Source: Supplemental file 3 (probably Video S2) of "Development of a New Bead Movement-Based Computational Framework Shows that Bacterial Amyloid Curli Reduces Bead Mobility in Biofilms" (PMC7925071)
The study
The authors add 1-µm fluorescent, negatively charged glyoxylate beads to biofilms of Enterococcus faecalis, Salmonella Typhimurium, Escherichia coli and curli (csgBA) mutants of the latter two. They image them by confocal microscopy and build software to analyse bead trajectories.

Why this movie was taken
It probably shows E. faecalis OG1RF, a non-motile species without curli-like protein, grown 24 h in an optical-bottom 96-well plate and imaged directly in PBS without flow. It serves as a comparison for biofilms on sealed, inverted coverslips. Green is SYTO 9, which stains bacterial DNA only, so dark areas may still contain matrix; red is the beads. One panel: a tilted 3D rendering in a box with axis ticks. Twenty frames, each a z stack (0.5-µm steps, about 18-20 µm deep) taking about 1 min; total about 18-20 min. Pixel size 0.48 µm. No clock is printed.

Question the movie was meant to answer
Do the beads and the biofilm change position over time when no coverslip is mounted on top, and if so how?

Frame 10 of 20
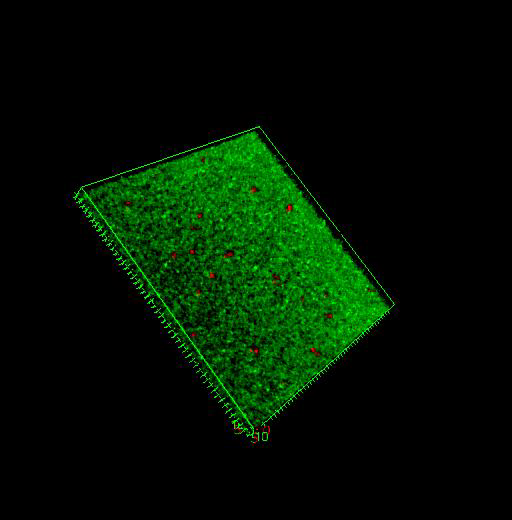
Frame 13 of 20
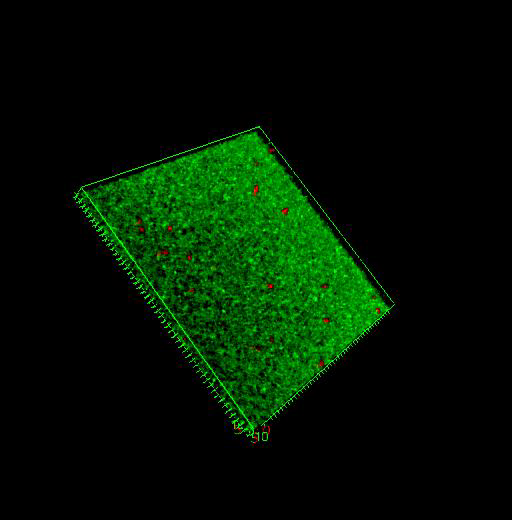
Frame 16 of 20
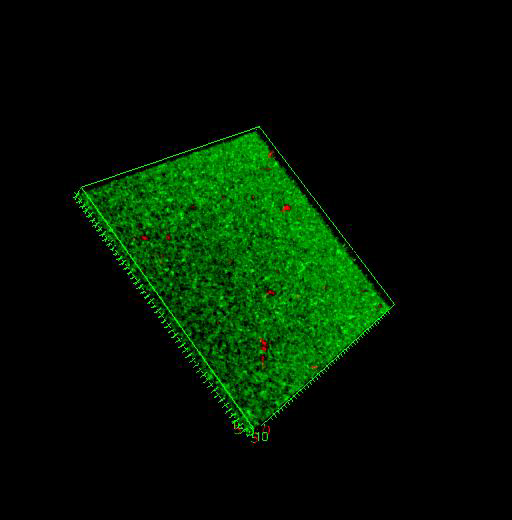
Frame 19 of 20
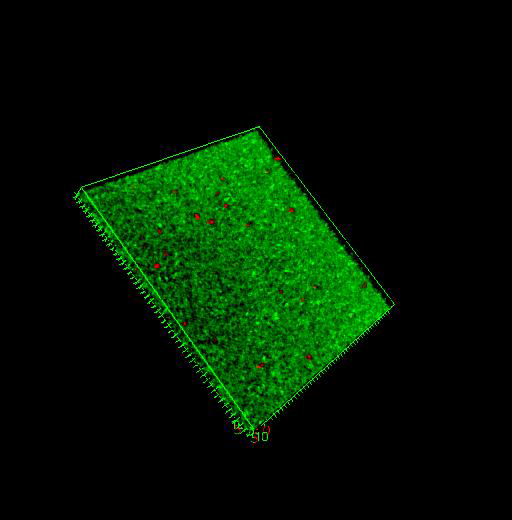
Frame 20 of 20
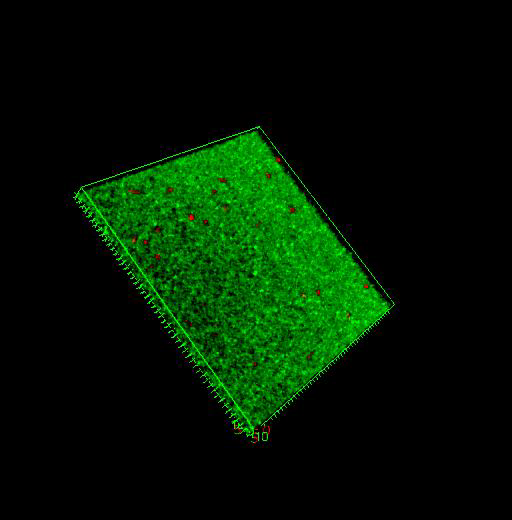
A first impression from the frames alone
Held beads stay put while the cells around them appear to turn over: anchored to the floor or matrix rather than caged by cells?. Seen: the margin bead stays within roughly one or two of its own widths for about 11 min, and the far-corner bead does much the same earlier. Over the same period the fine SYTO 9 grain, dense lawn included, is largely replaced from stack to stack. Established: a cage of neighbouring cells holds a particle only as long as the neighbours themselves stay. Inference: if the grain change reflects real cell movement, these beads are probably held by something longer-lived than the visible cells. That could be unstained matrix (SYTO 9 does not report it), the well floor, or a basal layer of attached cells under a mobile upper layer. The earlier explanation of crowding by cells does not sit easily with this.

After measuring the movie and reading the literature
Two lingering beads are slow, not still
Two beads do linger in one area for about 11 minutes while the bacterial pattern around them changes, but both keep shifting by several bead diameters a minute, so they look like unusually slow beads rather than beads fixed to the floor; what slows them is untested.

What would decide this finding, bead depth relative to the glass and a matrix stain, cannot be had from one tilted rendering. The cause of the slowing is therefore untested. What can be tested is whether the beads are still and whether their neighbours change.

The neighbours do change. The fine DNA-stain pattern correlates only 0.10-0.22 from one stack to the next, against 0.97-0.99 in the S. Typhimurium movie and 0.90-0.96 in its curli mutant. Most of this is probably real movement, though depth shifts or noise may add to it, and the dense strip keeps more of its coarse pattern (0.40).

Two beads also linger: 2 of 178 tracks last ten or more frames, and shuffled frames never give tracks this long. They are not merely lucky. If all beads shared one mobility, two such tracks would appear in at most 1.7% of simulated movies with a similar track count.

But 0 of 2 are still. Their median step is 2.6-2.9 screen pixels a minute, against 0.17 for long-lived beads in S. Typhimurium. On an approximate scale that is 3-4 um, several times the 1-um bead, and the corner bead creeps. They looked still because a bead is drawn several times wider than it is. At this scale they can leave their immediate neighbours every minute, so cell turnover is no paradox (inference).

A random walk at each bead's own step size stays this compact in 19% and 52% of simulations; free diffusion in water almost never does. So hindered diffusion in a slow subset suffices and rigid sticking is unlikely. A soft matrix pocket remains possible for the margin bead, whose displacement levels off, but that is one bead with twelve points. That bead may also move partly with nearby cells: the pattern matched its step in 4 of 11 cases against 1 of 11 mirrored. This fell to 2 against 2 with wider masking and was missing for the corner bead and other beads.

The one comparable movie, E. faecalis on a coverslip, has no such long track (0 of 1).

The source paper already covers the ground. It describes optical-bottom beads apparently trapped near the glass, moving biofilm, diffusive beads, velocity independent of cell density, and a possible role of matrix. It also says no E. faecalis track exceeded 10 min, and Fig 3D shows none well beyond 10 frames, so the trapped-bead remark is not clearly plotted for these wells. Confined and mobile beads within one biofilm are known elsewhere (PMC5460257). Only the bead-against-neighbour comparison is added here.

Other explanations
(1) Rigidly stuck to the glass: about 5%. For: the paper says some beads look trapped at the glass. Against: 0 of 2 are still, with steps of 2.6-2.9 px against 0.17 px, and the corner bead creeps. Stage drift was not excluded separately; the two beads' steps do not agree (r = -0.22, five steps).
(2) Loose tether or soft unstained matrix pocket, margin bead only: about 15%. For: MSD plateau, distinct slowness. Against: 1 bead, 12 points, and a random walk is not excluded (19%).
(3) Margin bead carried with nearby cells in a slowly deforming dense patch: about 10%. For: grain fits its step better than the mirrored step (r 0.156 against 0.089; peak within 1 px in 4 of 11 steps against 1 of 11, chance 3%), and the dense strip keeps more coarse pattern. Against: it fades when more of the bead's hole is masked (2 of 11 against 2 of 11), is no better than zero shift, is 1 of 11 for the corner bead and about 3 of 100 for other beads.
(4) Grain loss from noise, depth shift or rendering alone, or different beads swapping into one site: about 5% together. Against noise: the same pipeline keeps 0.90-0.99 in two movies, but gain settings are unknown. Against swapping: bead spacing and shuffles, but the one-minute interval cannot rule it out.

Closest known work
PMC7925071 (source, opened, read in full) is nearest: same beads and biofilm; beads apparently trapped near glass, fluid biofilm, density-independent velocity, possible role of matrix. What is left: only the side-by-side measure of bead and cell-pattern turnover, for 2 beads in 1 movie. PMC5460257 (opened by keyword passages): 1-um beads in P. fluorescens biofilms, split into confined and mobile populations, with compliance differing by region. It differs in species and in having about 135 s series and no cell turnover. PMC8950232 (search listing only): particle tracking describes S. pneumoniae and S. aureus biofilms as inhomogeneous soft solids.

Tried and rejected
My first account, that these were simply the luckiest beads of one population, was rejected by simulation. Rectangular windows gave false grain persistence (up to 0.98) by including lawn edge and axis lines; replaced by interior polygons. A first local flow estimate seemed to show the margin bead moving with its surroundings; its peak correlations (0.21-0.40) mostly overlap the null (0.26-0.38), and the match faded with wider masking. A third lingering bead in the dark gap by the box edge (frames 12-20) creeps about 17 um, and its depth is ambiguous.

